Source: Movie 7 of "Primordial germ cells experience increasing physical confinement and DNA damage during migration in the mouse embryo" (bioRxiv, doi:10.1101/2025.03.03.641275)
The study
The authors use fixed tissue and live imaging of mouse embryos and hindgut explants, E7.5 to E9.5, to describe how primordial germ cells (PGCs, the precursors of sperm and eggs) migrate through different tissues and how their surroundings affect them.

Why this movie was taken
It compares PGCs in cultured E9.5 hindgut explants with and without GM6001, an inhibitor of matrix metalloproteinases (enzymes that remodel extracellular matrix). Left panel: control with DMSO solvent (0.2%). Right panel: 10 µM GM6001 in DMSO. Both show Sox2-eGFP, which labels PGCs, in greyscale; the matching figure places these PGCs in the hindgut mesentery. Other cells and the matrix are not separately labelled. Spinning disk confocal, denoised. The printed clock (hh:mm) runs from 00:00 to 01:55 over 24 frames, about 5 min apart if evenly spaced. The scale bar length is not stated for the movie; it is 10 µm in the matching figure.

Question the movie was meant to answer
How do the shape, movement and integrity of PGCs over time compare between control and GM6001-treated explants?

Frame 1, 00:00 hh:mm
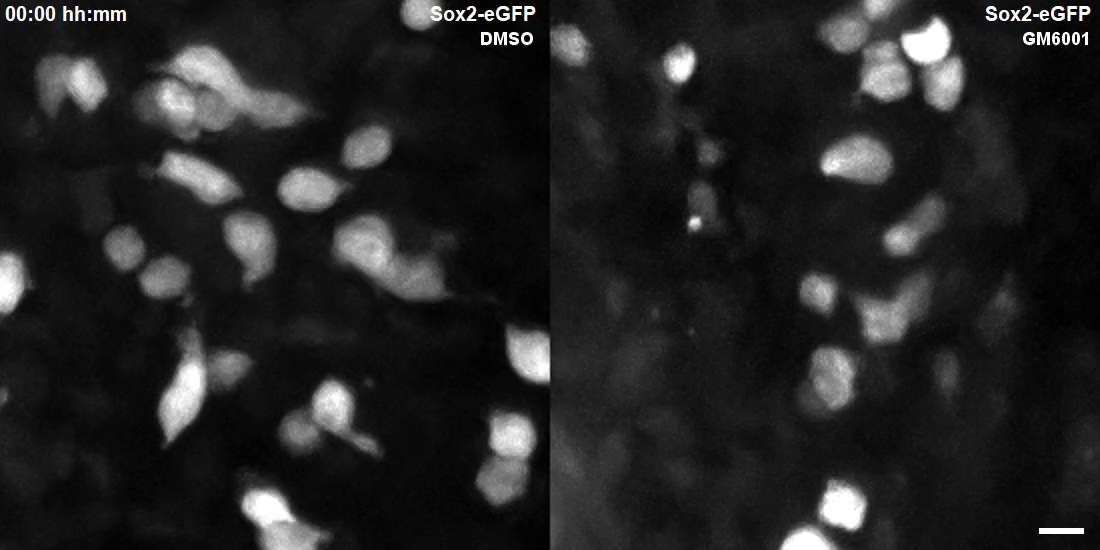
Primordial germ cells at E9.5 are leaving the hindgut and crossing its mesentery on the way to the future gonads, and here they sit as Sox2-eGFP-positive single cells and small groups among unlabelled mesenchyme and matrix. In other work, mouse PGCs extend long, actin-rich protrusions before they move, although their migration mode and the site of contractile force are not settled, and CXCL12 from the gonadal ridge guides the last leg (PMC12409985). Kit ligand (Steel factor) sustains their survival and motility more than it sets their direction (PMC3188585). They must also squeeze through whatever gaps the tissue offers. Matrix metalloproteinases could widen those gaps, release matrix-bound signals or trim adhesion proteins; GM6001 blocks them broadly, in neighbouring cells as well as PGCs, so any effect may be indirect.

Control PGCs already look polarised: several are spindle- or teardrop-shaped, with tapered ends or a thin process, while others are rounded or touch a neighbour. In GM6001 many PGCs are more compact or angular, but one is teardrop-shaped and others are elongated or bent, so inhibition has not abolished asymmetry. A small, very bright body beside a dim cell there could be a cell fragment, though one frame cannot establish that. Fewer PGCs lie in the treated field, which may only reflect where each explant was imaged. Shape suggests motility but does not prove it; the coming frames must show who moves and who stays intact.

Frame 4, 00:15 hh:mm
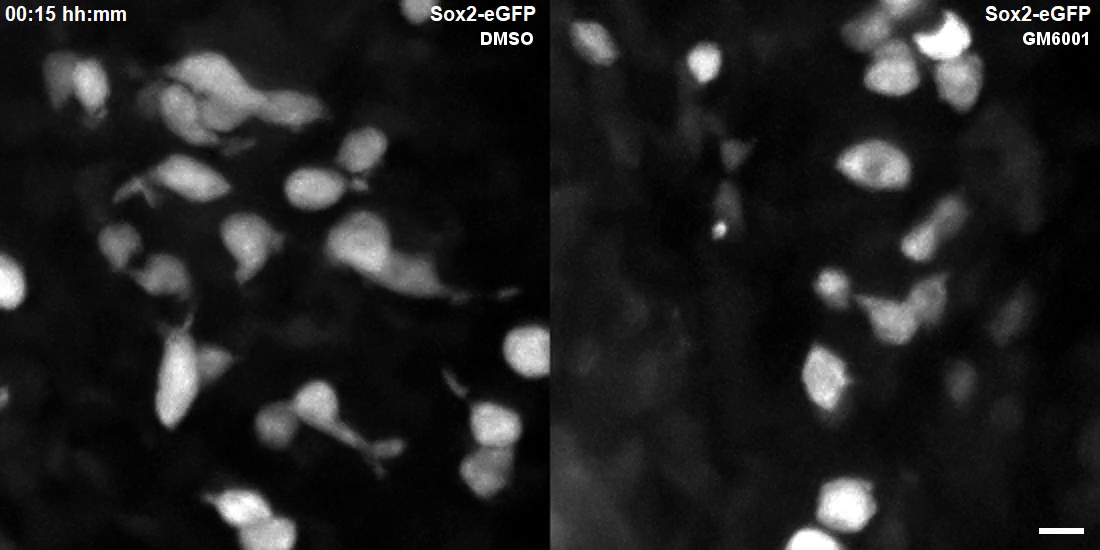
Control PGCs are actively probing the mesentery while their cell bodies advance little. One PGC lengthens its process over 15 minutes until it reaches about two cell-body widths, and its tip forks; another grows a branched process from its tapered end. A compact PGC touching a neighbour sends out a slender process within about 10 minutes, so a rounded outline does not mean an inactive cell. This growth probably reflects local actin assembly, with branches testing different gaps or adhesion sites.

One thin process ends in a bright piece that was joined by a faint thread and now looks separate. It may have been shed, or the thread may have become too thin or left the focal plane.

GM6001-treated PGCs still reshape, becoming more angular and making short points, but none extends a comparable long process. Most shift in the same direction, suggesting tissue drift more than migration. The bright body stays beside its dim neighbour, so its origin remains unresolved.

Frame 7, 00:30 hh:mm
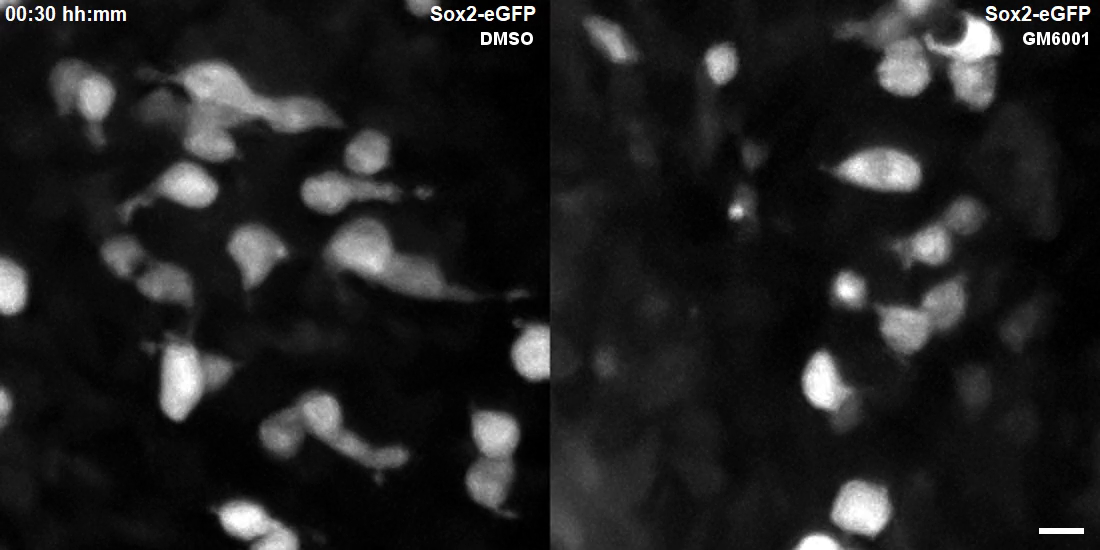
Control PGCs are remodelling their processes, extending some while withdrawing or consolidating others. The compact PGC beside a rounded neighbour lengthens its slender process to more than one cell-body width, with a small bright bead just beyond the tip. The previously forked process becomes thicker and blunter, while the branched process on another PGC simplifies to one bent arm. Probably, unsuccessful branches collapse as actin assembly and cytoplasm concentrate in one arm. The cell bodies still advance little.

The apparently separated piece ahead of the long thin process stays aligned with its tip, so a thread too thin to resolve remains as plausible as shedding. Elsewhere, a thin rod near a paired PGC shortens and disappears, either by retraction or by leaving focus.

GM6001-treated PGCs can also initiate protrusions: one grows a fine point from its tapered end, and another rounds up and sprouts a short, forked process within about 10 minutes. Metalloproteinase inhibition therefore does not block protrusion, though these remain shorter than control processes. Shared drift still dominates their displacement.

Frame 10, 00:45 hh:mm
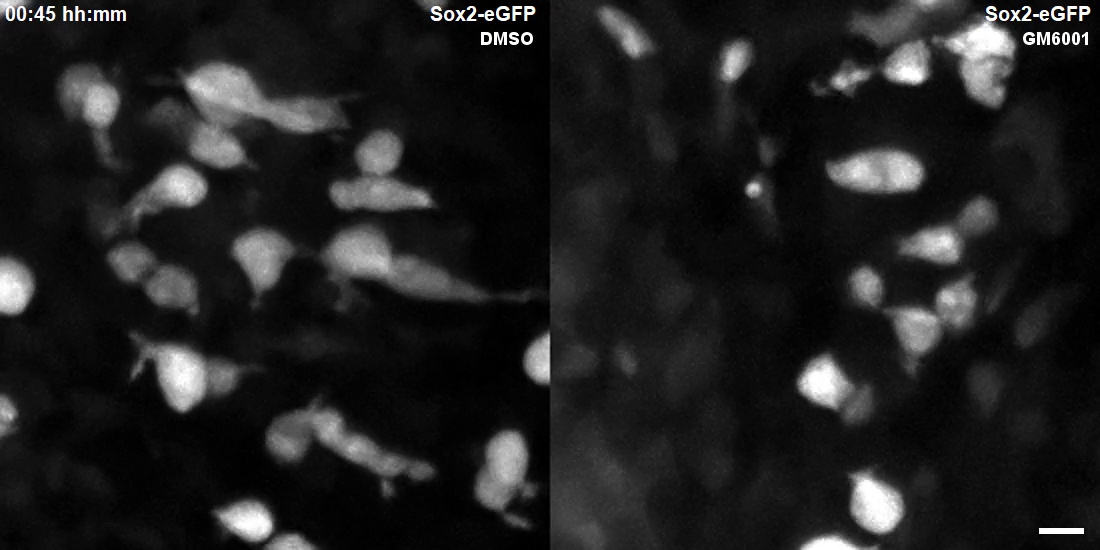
Control PGCs now turn protrusion into body movement. The compact PGC beside the rounded neighbour pours its bulk into its slender process: the process reaches the bead ahead and thickens while the cell's rear moves up, farther than that neighbour drifts. The formerly forked process likewise fills as its cell body shrinks into a sausage shape. Probably, rear actomyosin contraction drives cytoplasm forward past an anchored tip. The thin process regains a continuous thread to its bright piece, making shedding unlikely.

One GM6001-treated PGC, near a bright cluster, extends a long, beaded, crooked process between 00:35 and 00:40, so inhibition does not prevent long protrusions, as earlier frames suggested. Five minutes later the far part of the process has gathered into an irregular clump, still joined to a smaller cell body by a thin thread. Cytoplasm may be starting to pass into the process through this neck; the neck could also rupture, but the cell has not visibly come apart. Other treated PGCs reshape, and the large spindle-shaped one fills its fine point, yet most still mainly drift.

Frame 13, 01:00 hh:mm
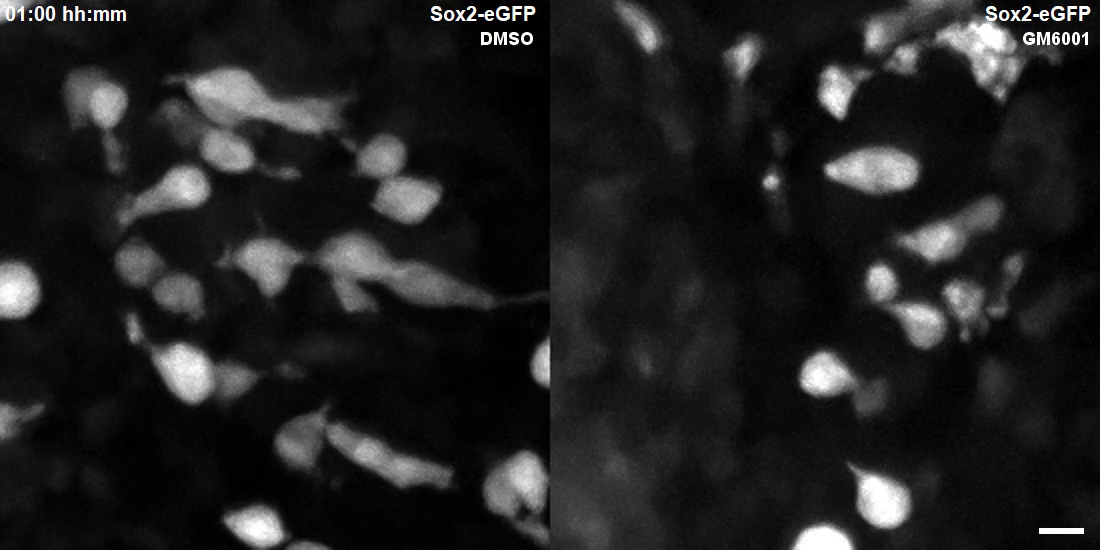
A control PGC now completes a step: the compact cell that had poured into its slender process draws in its rear by nearly half its length while its front barely advances, leaving a plump oval body shifted past its slower neighbour. Rear actomyosin contraction against an anchored front probably drives this. The lower sausage-shaped PGC, which had filled the formerly forked process, advances more modestly, and another sends out a fine, beaded process.

In GM6001, the PGC near the bright cluster relocates through its own process: the clump at the far end grows nearly threefold in area into a compact, tapered body, about 15 µm from the original cell body if the scale bar is 10 µm, as that original body loses more than half its area. Cytoplasm probably flowed through the narrow neck, whose link has become very faint by 01:00, so the small remnant could yet be lost.

Integrity looks worse elsewhere. The bright cluster becomes ragged and lumpy, and a once compact PGC turns knobbly beside a newly bright, beaded strand. Fragmentation or blebbing would explain both, but the strand may belong to another cell entering focus. Other treated PGCs grow short points with little net movement.

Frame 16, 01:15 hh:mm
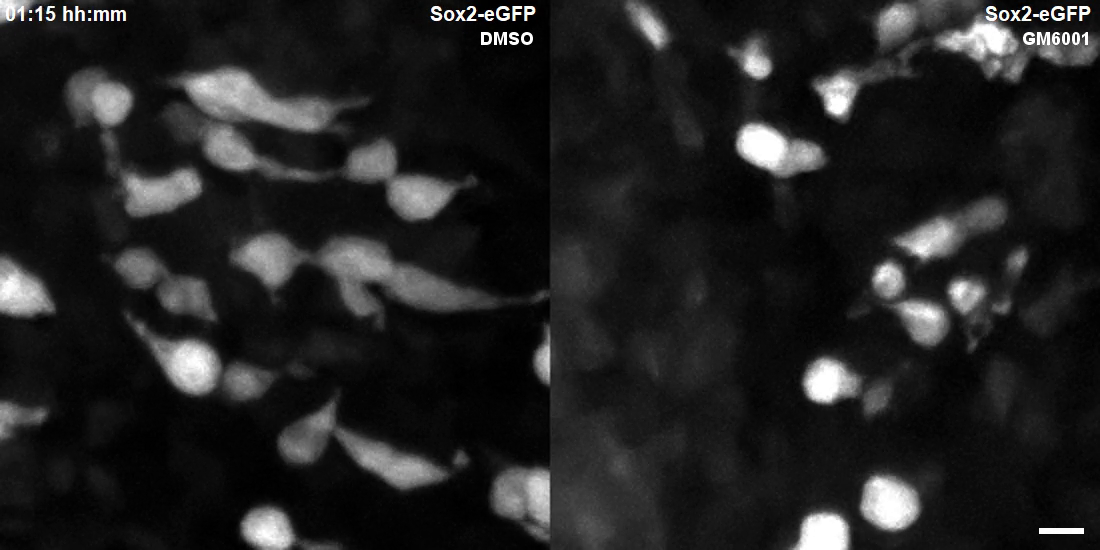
A GM6001-treated PGC makes the largest single displacement seen so far, so metalloproteinase inhibition does not block rapid translocation. The large spindle-shaped cell first swells a rounded bulb at its tapered tip. Between 01:05 and 01:10 most of its bulk passes into that end, carrying the body about 17 µm forward (if the scale bar is 10 µm), close to one cell length, with a thin tail behind. Bleb-like, pressure-driven flow probably fills the front as the rear contracts. By 01:15 a dimmer, thicker lobe lies behind it, perhaps the tail refilling or another cell. The small bright body is no longer distinguishable where this cell has arrived.

The treated PGC that passed through its narrow neck finishes emptying its old body, becomes a compact, bright cell by 01:10 and still trails a dim strand. The knobbly treated PGC farther away becomes more compact but has ragged material beside it, so it may be consolidating while leaving fragments. The lowest teardrop PGC rounds up; the bright cluster stays ragged.

Control PGCs continue extending and filling: one stretches its fine process almost to a neighbouring PGC, another pours into its tapered arm and becomes blocky, and their outlines remain mostly continuous.

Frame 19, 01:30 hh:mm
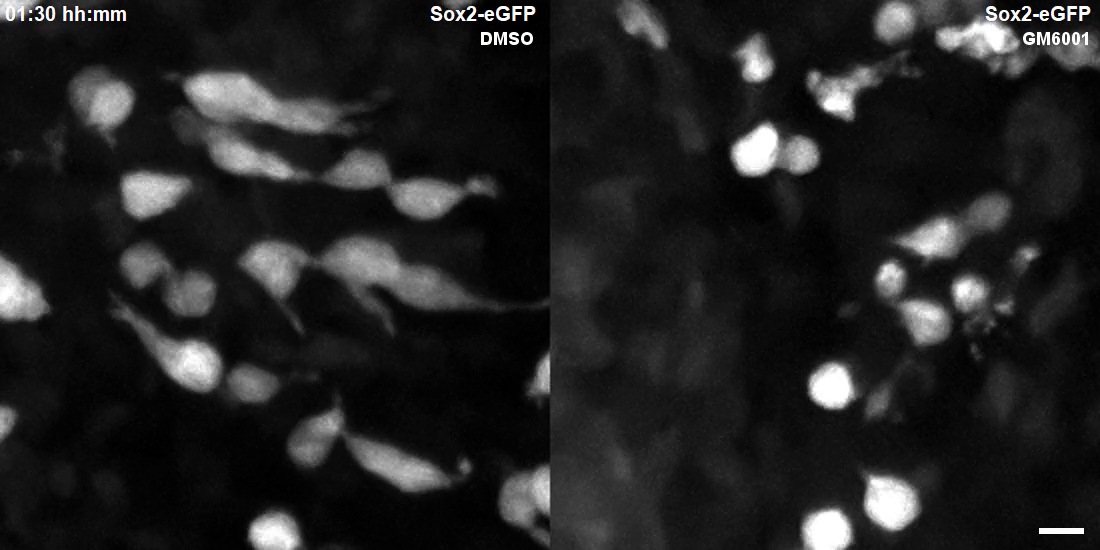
Control PGCs keep feeding cell bulk into their processes. A rounded PGC in the upper row sends a swelling along its thin process, which thickens until body and process form one spindle, probably as rear contraction drives cytoplasm forward. Two central PGCs lengthen side stubs into slender processes, one nearly a cell body long, while the blocky PGC smooths into a wedge.

In GM6001, the bright PGC that jumped forward bulges into two lobes by 01:25, then gathers into one body with a new bulge by 01:30. Bleb-like contractility thus persists without further net travel. Its dim companion rounds into a distinct sphere; because it swelled where the thin tail had been, it may be a rear lobe of the same cell, although its sharply different brightness leaves a second, overlapping cell possible.

Integrity now fails in the other PGC that relocated. Having squeezed through its narrow neck and become compact, it breaks into lumps and lobes from 01:20 and keeps a ragged strand behind it, so rapid passage is followed by blebbing or fragmentation. Near the knobbly PGC, ragged material breaks into separate specks, supporting fragmentation, while that cell's own body stays round. Other treated PGCs stay compact; the lowest teardrop cell regrows only a short point. Faint specks also appear in the control, so debris is not exclusive to treatment.

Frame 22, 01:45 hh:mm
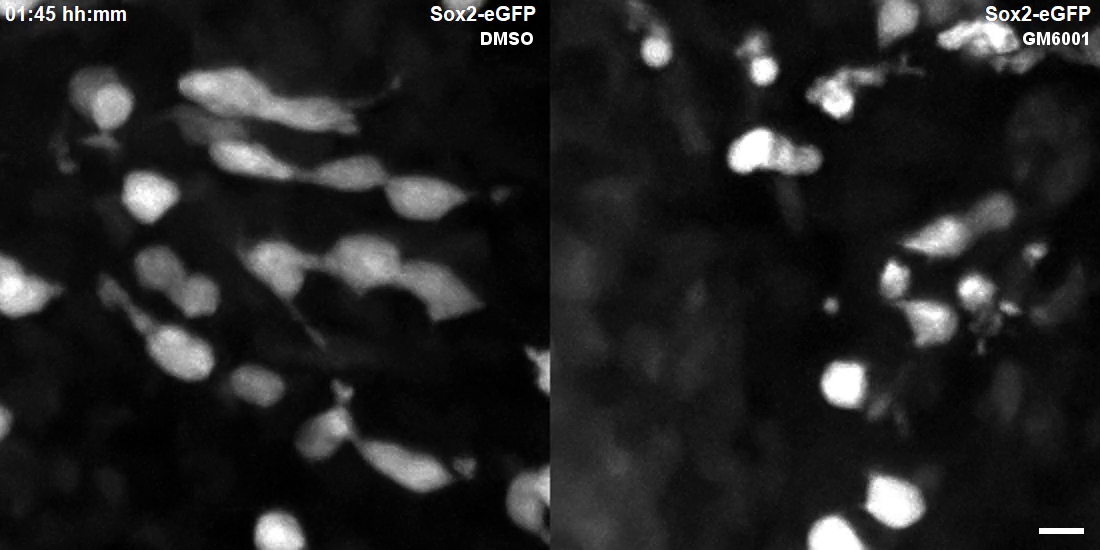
Control PGCs now retract and consolidate protrusions while staying largely intact. The central PGC withdraws its very long leading process within about 10 minutes of 01:35, leaving a broad, blunt front, while its neighbour's side process disappears. A third PGC lengthens its fine process, and the wedge-shaped cell rounds up, so cells probably keep retesting adhesion sites rather than committing to one path.

GM6001-treated PGCs shift cell content between rounded lobes. The bright PGC and its dim companion form a chain of similarly bright lobes by 01:40; five minutes later, brightness is concentrated at one end, with a narrow, knobbly extension behind. This favours cytoplasm flowing through one constricted cell, although overlap remains possible. One elongated upper PGC gathers into a bright round bulb within five minutes, by 01:45, leaving a dim remnant; its neighbour keeps a similar bulb and remnant that it had formed earlier. Again, pressure-driven flow is a plausible cause. Another PGC extends and withdraws a short point within 10 minutes. The PGC that relocated through a narrow neck stays ragged with its strand, and debris persists. A compact isolated speck appears where a faint elongated piece had lain nearby, perhaps condensed from it.

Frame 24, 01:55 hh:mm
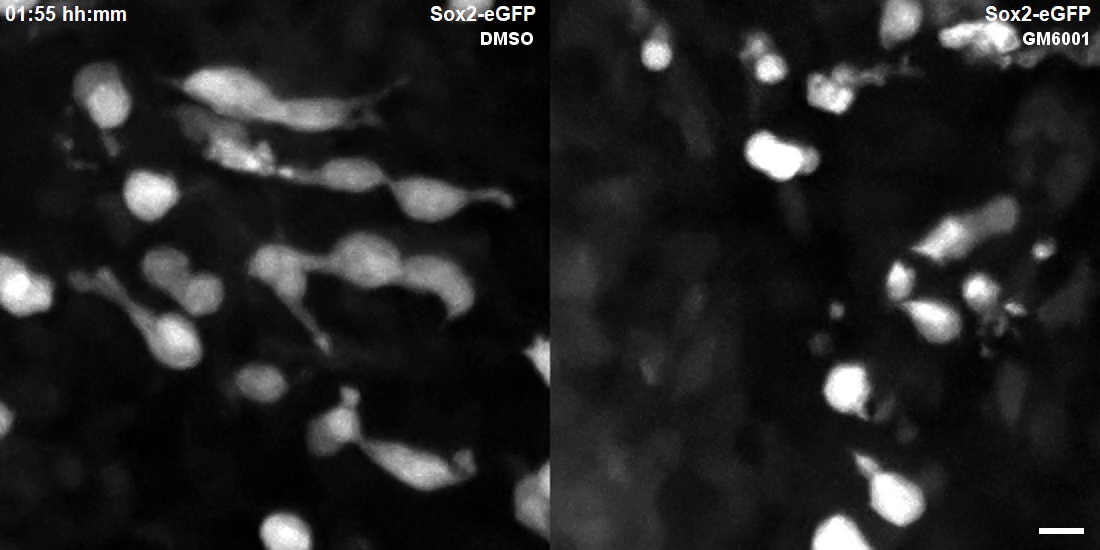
Control PGCs resume extending, but one now loses its smooth outline. The PGC at the rear of the upper chain turns from a spindle into a lumpy, beaded body within five minutes, with bright specks along its link to the next cell. Blebbing or early fragmentation would fit, so ragged outlines are not unique to GM6001, though whether this cell ruptures is not shown. At the chain's other end, the leading PGC rejoins the bright piece ahead through a thick, hooked process. A central PGC curls its blunt front into a hook, while another thickens its thin process and swells its tip, probably as cytoplasm enters.

In GM6001, the bright PGC gathers its chain of lobes into one oblong body with a small knob, supporting flow within one cell. The lowest teardrop PGC sprouts a short, knobbed process within five minutes. Ragged strands and specks persist, including around the PGC that earlier moved through a narrow neck.

Over the movie, inhibition spared protrusion and allowed two rapid relocations, one followed by lasting raggedness and the other by repeated lobing. Treated PGCs made fewer long, smooth processes and looked ragged more often; one field each cannot establish cause.

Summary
PGCs move through the mesentery by extending a process, anchoring it and moving cytoplasm into it. The anchoring, and the actin assembly and actomyosin contraction that probably drive these steps, are inferred; only Sox2-eGFP is visible. Control PGCs grew long or branched processes by 00:15–00:30, then filled some between 00:30 and 01:00, when one drew up its rear and passed a neighbour. They kept extending and retracting processes through 01:45, so most activity was repeated probing with modest net travel. By 01:50–01:55, one control PGC became lumpy and beaded.

GM6001-treated PGCs made mostly short points, and shared tissue drift explained much of their displacement in the first hour. Two made striking relocations (distances assume a 10 µm bar). One shot out a long, beaded process by 00:40 and passed its bulk through a narrow neck, about 15 µm by 01:00; it was compact by 01:10 but lumpy and ragged from 01:20 to the end. The other jumped about 17 µm, nearly one cell length, between 01:05 and 01:10, then bulged into shifting lobes. The bright cluster and another PGC became ragged by 01:00, and specks separated beside that PGC by 01:30. Other treated PGCs stayed compact and intact.

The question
The movie answers partly. Control PGCs more often form long, smooth processes and spindles (00:30, 01:00, 01:30), and most keep continuous outlines. GM6001-treated PGCs are more often compact, knobbly or apparently fragmented (01:00–01:55). Most show little movement beyond drift, yet the fastest relocation occurs in a treated cell, and another that relocated turned ragged. A control PGC moved a comparable distance, but over about 35 minutes (00:30–01:05), and stayed smooth. Metalloproteinase activity therefore seems to favour steady elongation and integrity without being strictly required for movement. The late control cell shows that raggedness is not exclusive to treatment. One field per condition, few cells, tissue drift and cells leaving focus prevent a reliable average-speed comparison, and GM6001 could act through surrounding tissue.

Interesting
1. Control PGCs line up in chains joined by thin links (01:30, 01:55). Cells might follow one another, share a matrix track or remain tethered by adhesion. The alignment is clear; true contact is moderately likely. Mosaic membrane labelling, E-cadherin and matrix staining, and photoactivated GFP would separate contact, shared tracks and cytoplasmic continuity.

2. PGCs in both conditions relocate by passing their bulk into a process, but the control process widens gradually (00:30–01:00), whereas two treated cells emptied through a narrow neck or tip (00:40–01:15; 01:05–01:10). The nucleus may limit passage, with pressure-driven flow following; in cancer cells in dense collagen, GM6001 slowed invasion and increased nuclear deformation (PMC6015082). Confidence in a nuclear limit here is low to moderate. Nuclear, membrane and myosin reporters, with myosin or ROCK inhibition, would test this.

3. Ragged PGCs often carry beaded strands or necks, including the late control cell, and one treated PGC turned ragged only after squeezing through its neck. That order makes mechanical damage plausible, but apoptosis could also produce the fragments; confidence in either cause is low. Live caspase and annexin V reporters, caspase inhibition and myosin inhibition could distinguish them, with volumetric imaging to exclude focus loss.

